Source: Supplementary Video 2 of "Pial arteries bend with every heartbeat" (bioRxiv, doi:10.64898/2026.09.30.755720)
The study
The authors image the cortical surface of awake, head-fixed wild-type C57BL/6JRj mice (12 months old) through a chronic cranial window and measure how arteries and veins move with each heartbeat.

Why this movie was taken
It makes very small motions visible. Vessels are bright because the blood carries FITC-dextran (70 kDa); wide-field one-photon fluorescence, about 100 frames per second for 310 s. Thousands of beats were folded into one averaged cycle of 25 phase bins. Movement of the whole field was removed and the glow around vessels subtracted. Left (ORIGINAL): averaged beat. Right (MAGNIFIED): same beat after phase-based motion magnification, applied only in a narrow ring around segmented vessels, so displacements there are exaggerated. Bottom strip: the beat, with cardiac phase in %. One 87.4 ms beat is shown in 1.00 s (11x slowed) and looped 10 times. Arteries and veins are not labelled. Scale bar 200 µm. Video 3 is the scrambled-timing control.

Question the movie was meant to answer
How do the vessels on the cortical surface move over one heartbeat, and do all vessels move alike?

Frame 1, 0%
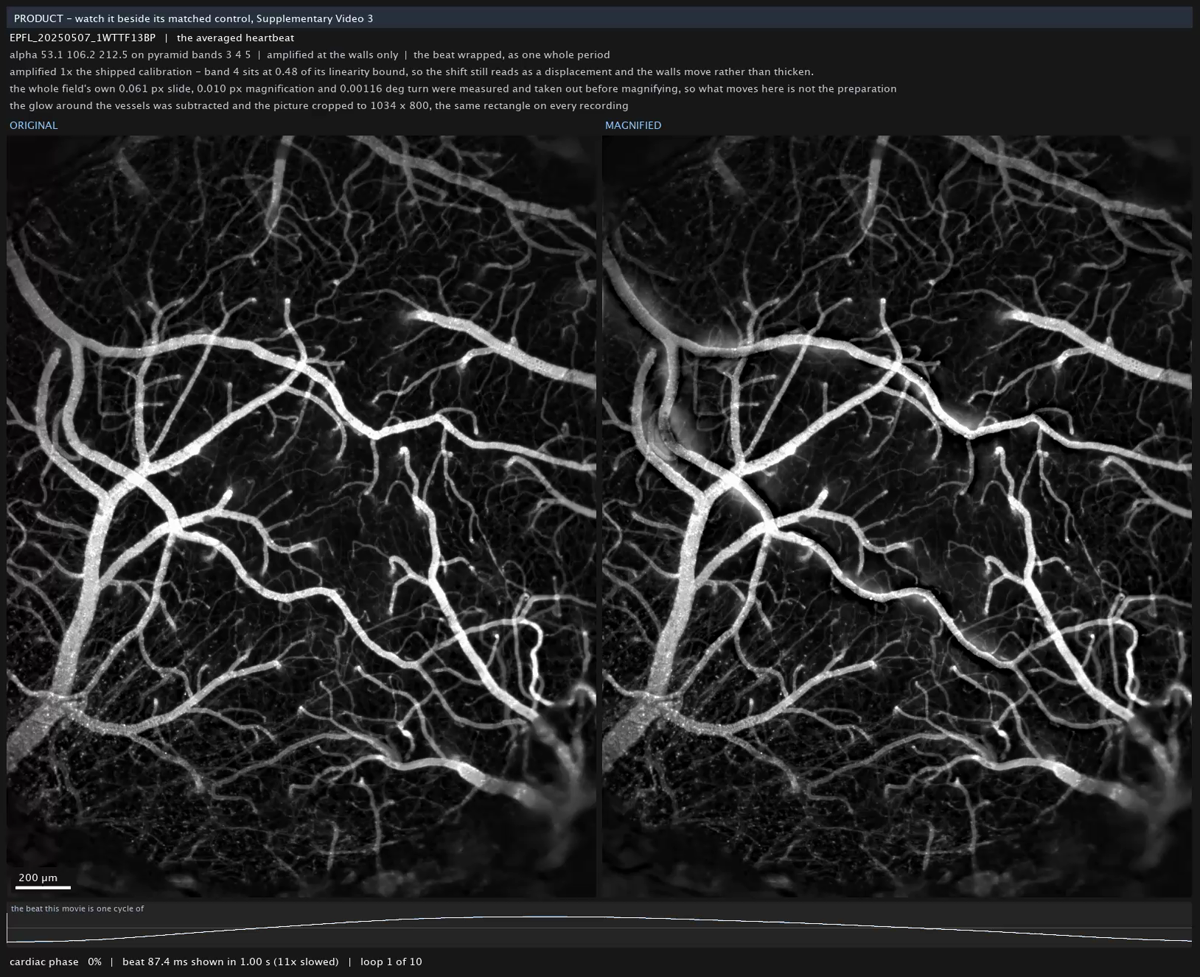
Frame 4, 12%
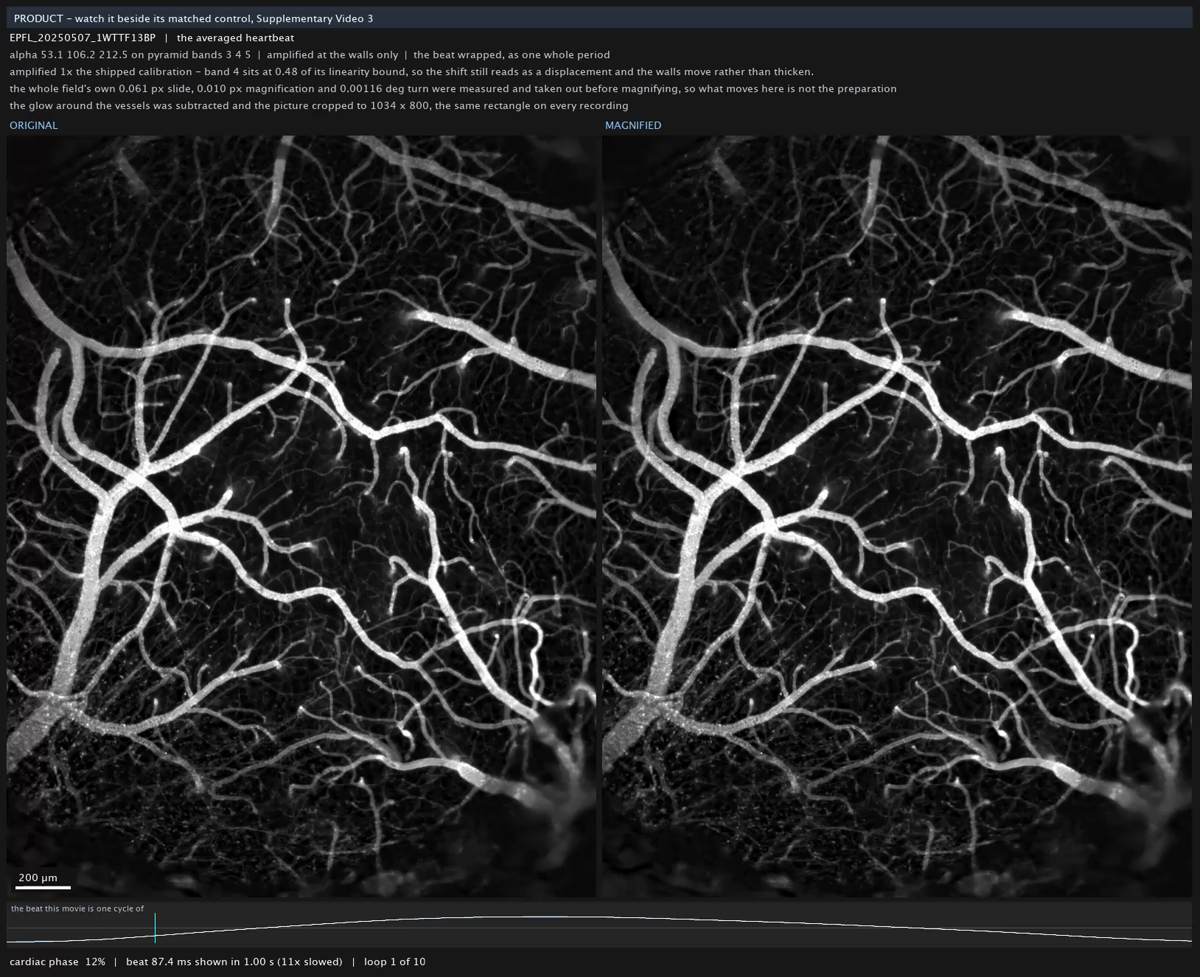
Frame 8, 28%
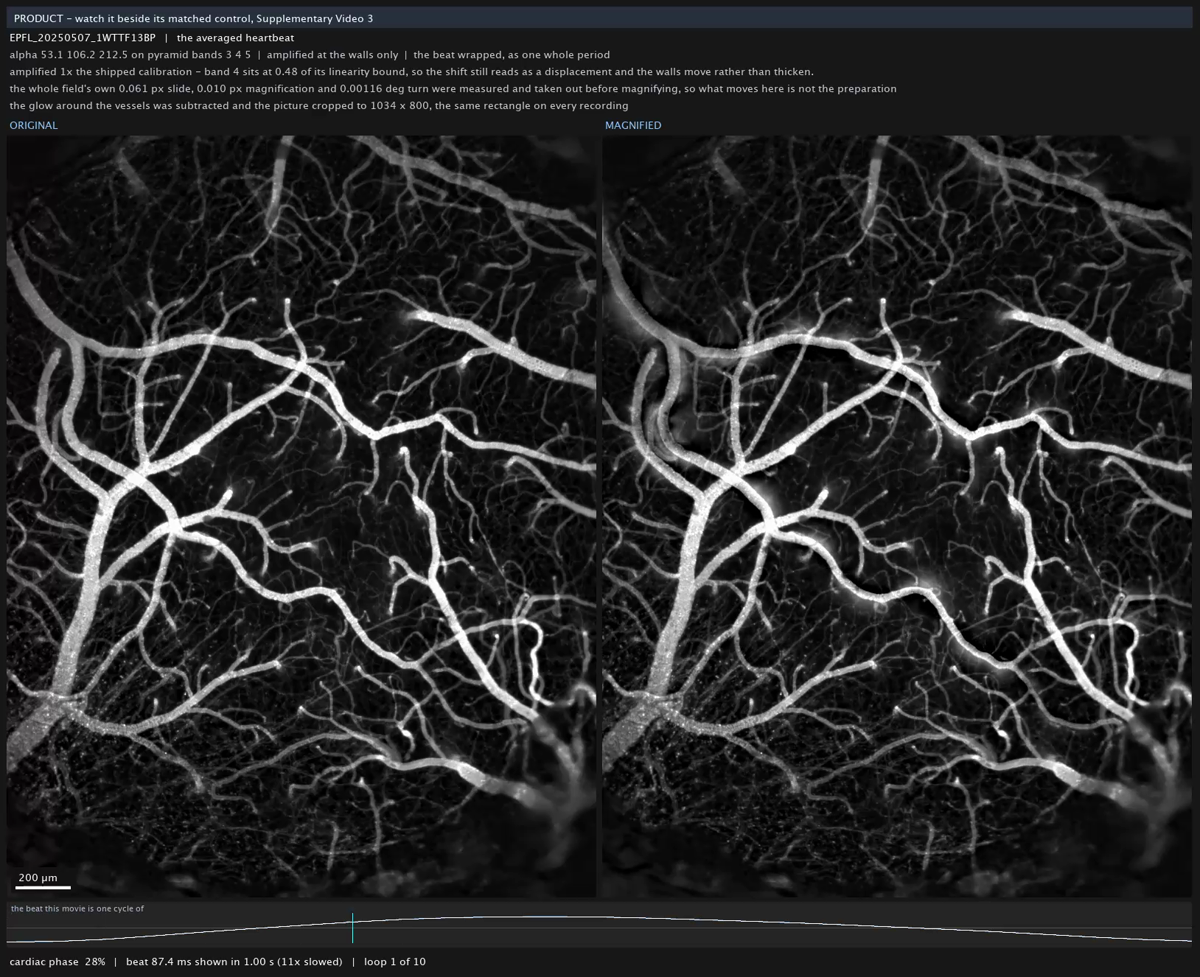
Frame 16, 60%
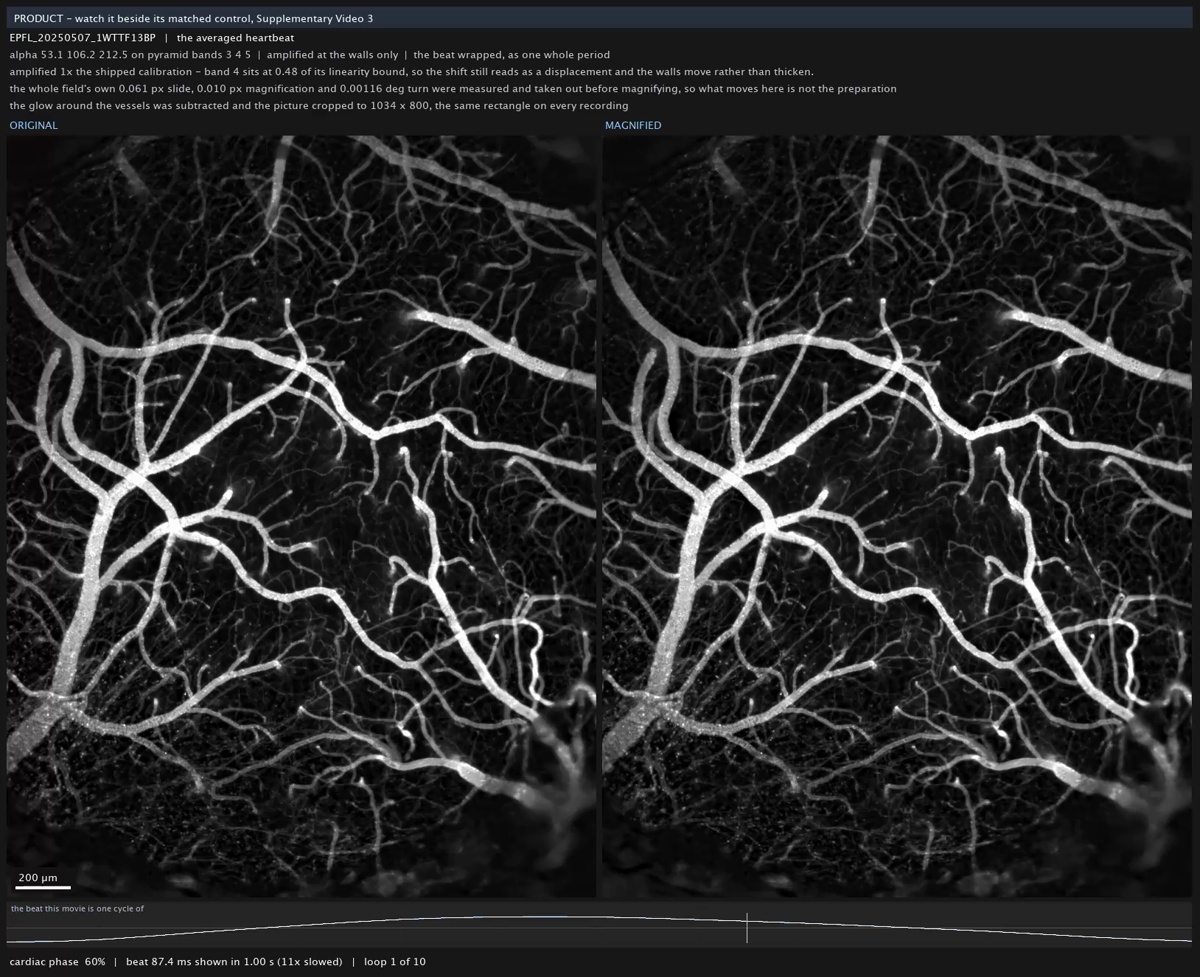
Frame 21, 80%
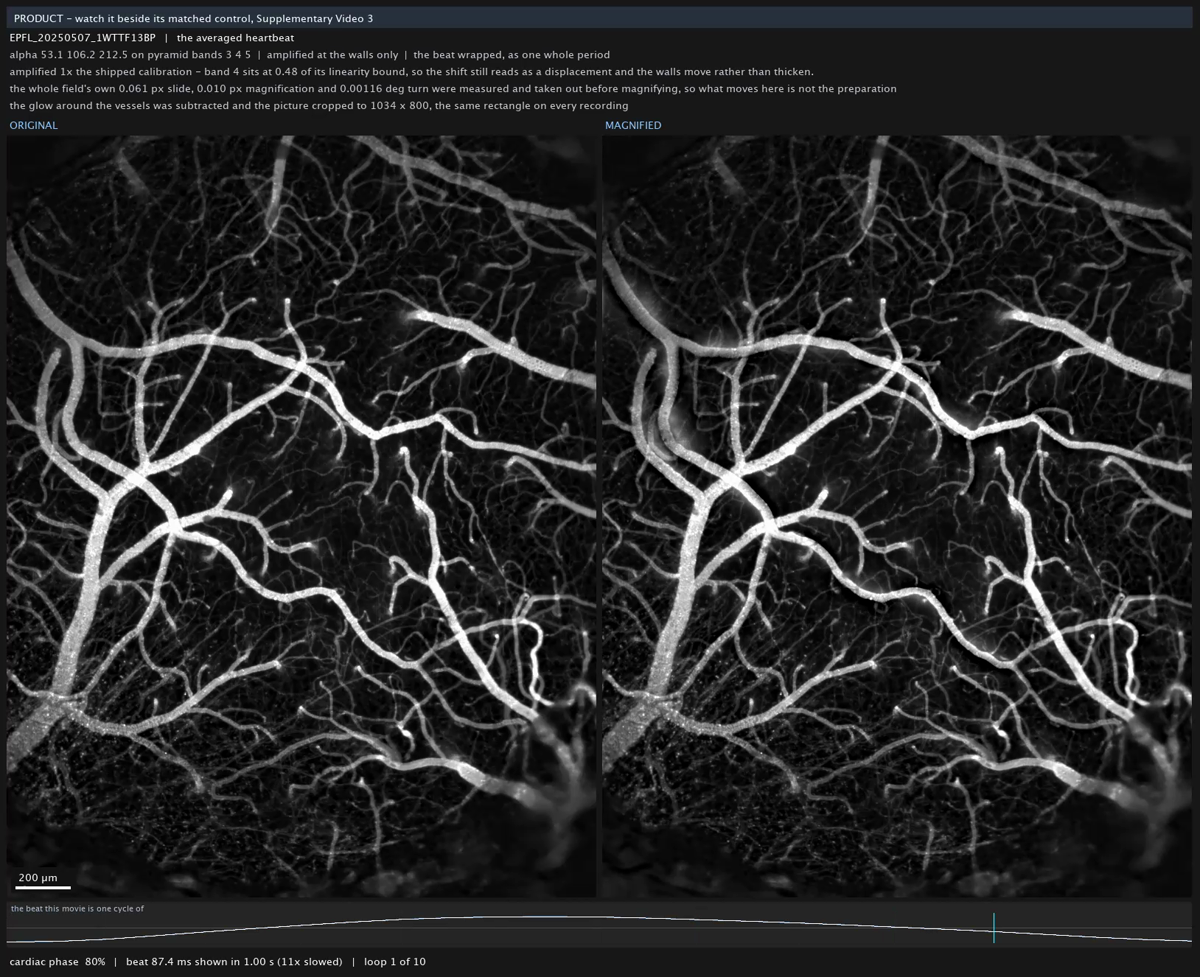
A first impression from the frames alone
Presumed arteries bow sideways at each bend every beat, and this exceeds their widening. Seen: one flank brightens while the other darkens. The sides alternate with curvature, are outward near 28-32% and reverse by 96%, with near-neutral frames at 12% and about 60%. My earlier estimates from the original panel were 0.5-1.5 µm of sway at most bends, against 0.1-0.2 µm of movement per edge from widening. Known: arterial pulsation is usually described as a change in diameter. Inference: at bends the pulse mainly moves the whole vessel, because axial wall lengthening or pressure thrust on the curved wall deepens bends between tethers. If so, diameter alone misses most of the wall motion.

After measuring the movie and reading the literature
Pulsing brain arteries bow outward at their bends
In one mouse's averaged heartbeat, 22 of 23 sharp bends of a brain-surface artery tree move outward as the artery widens, and at 19 of 23 this sideways shift exceeds the movement of each wall from widening; the sideways motion is the source paper's headline, but its link to the artery's resting shape is not stated there.

Pial arteries are usually described as pulsing in diameter. The first reader saw the winding tree bow sideways at its bends and proposed that this exceeds the widening. The observation is real, but its main claim is already the source paper's title. The cause was not tested, and only one artery tree could be mapped fully.

I measured the unmagnified averaged beat. Its peak-minus-trough image shows paired bright and dark flanks that swap sides along the tree; the scrambled-timing control is blank. Supplementary Fig. 1 confirms that the tree is an artery. Edge fits gave a median sideways excursion of 0.38 µm against 0.15 µm per wall from widening, with 0.002 µm for either after scrambling, and the sideways motion was the larger in 6 of 6 arterial segments. Vessels taken as veins gave 0.03 µm for both. Injected dilation or brightening was not read as shift.

"At each bend" needs narrowing. Shift exceeds widening at 19 of 23 sharp bends and 21 of 30 when gentle ones are included. The direction is more regular: 22 of 23 sharp arterial bends move outward at the peak, with vein crossings masked, against 12 of 23 in veins. Excursion is no more than the widening on nearly straight stretches and rises to about 0.6 µm at strong bends; both motions peak at 38-39 % of the beat. Veins also shift slightly more than they widen in 17 of 23 lobes, so it is the absolute size and the outward rule that set arteries apart. One vein beside the artery's bend moves with it, perhaps dragged.

In Video 1, another recording, the captioned artery follows the rule on 92 % of curved points; two unlabelled vessels do not.

Outward motion in phase with widening is what either pressure thrust on a curved wall or axial lengthening between restraints would give. Neither was isolated and tethers were not seen; the paper did not measure them. A free flexural wave, as described in retinal arteries (PMC10284541), fits less well.

The paper reports bending in 11 mice, alternating in sign with a 620 µm period. I found no statement that the alternation follows the artery's existing bends. That is the one addition. Whether it also explains the wavelength is mixed here. A chick membrane artery that changes curvature each beat (PMC4696805) is the nearest precedent.

Decisive next step: signed shift against resting curvature over all 19 labelled arteries, with axial tracking of branch points.

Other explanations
1. Magnification artefact: the effect is in the unmagnified panel and in raw Video 1. 0.02.
2. Residual whole-field slide: cannot be outward at opposed bends, and most veins in the same field hold still; the slide was removed (0.061 px in the movie header). 0.02.
3. Brightness change or dilation misread as shift: gain was fitted; injected gain and dilation give zero shift. 0.02.
4. Free travelling flexural wave with its own wavelength (the kind in PMC10284541). Against: in phase with widening and sign follows resting shape. For: the paper reports a 1.94 ms end-to-end lag, though dilatation lags equally, and the dominant period of shift and of curvature differ on one branch (740 against 470 µm). 0.08.
5. Helical out-of-plane bend: not excluded with one focal plane; the paper leaves it open. Could coexist.
6. Tissue or CSF pulsation pushing the artery: not directly tested; would not explain a sign set by the artery's own curvature. 0.03.

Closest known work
Nearest: the source preprint 10.64898/2026.09.30.755720 (opened): same motion and same claim against widening; left over is only the rule that the artery moves outward at its existing bends.
Nearest other paper: PMC4696805 (opened by passages): chick chorioallantoic arteries; one translates sideways, one expands, and a curved one changes its radius of curvature cyclically; vein motion negligible. Same kind; not brain, no count of outward bends, no comparison with widening in the passages read.
PMC10284541 (opened by passages): antisymmetric flexural pulse wave in retinal and carotid arteries at mm/s, treated as a travelling mode; not tied to resting bends in those passages.
PMC13387277 (opened by passages): lateral pulsation of retinal veins, with wall curvature against amplitude in one subject.
PMC6242982 (opened by passages): mouse MCA diameter pulsation after removing rigid translation. The source paper says unreported bending is visible in its Movie 2; I did not see it.
PMC7771676 (opened by passages): perivascular flow model with rigid artery motion.
PMC8414815 (abstract only): artery buckling theory.

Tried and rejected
Rejected by test: magnification, field slide, gain, dilation leaking into shift, compression noise; dependence on vein crossings, smoothing scale or curvature threshold.
Came out against or mixed: shift does not exceed half-width at 4 of 23 sharp bends or 9 of 30 in all; veins show shift > width in 17 of 23 lobes at tiny absolute size; one vein correlates negatively with curvature (-0.53) and one positively (0.61); vein beside the artery moves 0.26 µm; wavelength match fails for the dominant period on one branch; smoothing curvature does not separate thrust from lengthening (best at 20-80 µm, branch-dependent); two of three vessels in Video 1 do not follow.
Not run: axial tracking, beat-by-beat fits, other animals' folded beats (not available).
Caveats: centre lines placed from my waypoints; two right-hand vessels taken as veins are unlabelled in Supplementary Fig. 1; lobes within one tree are not fully independent; the Video 1 beat phase came from edge motion itself and its outward sign rests on a small width signal. Checks failed by coding error; a check produced nothing.

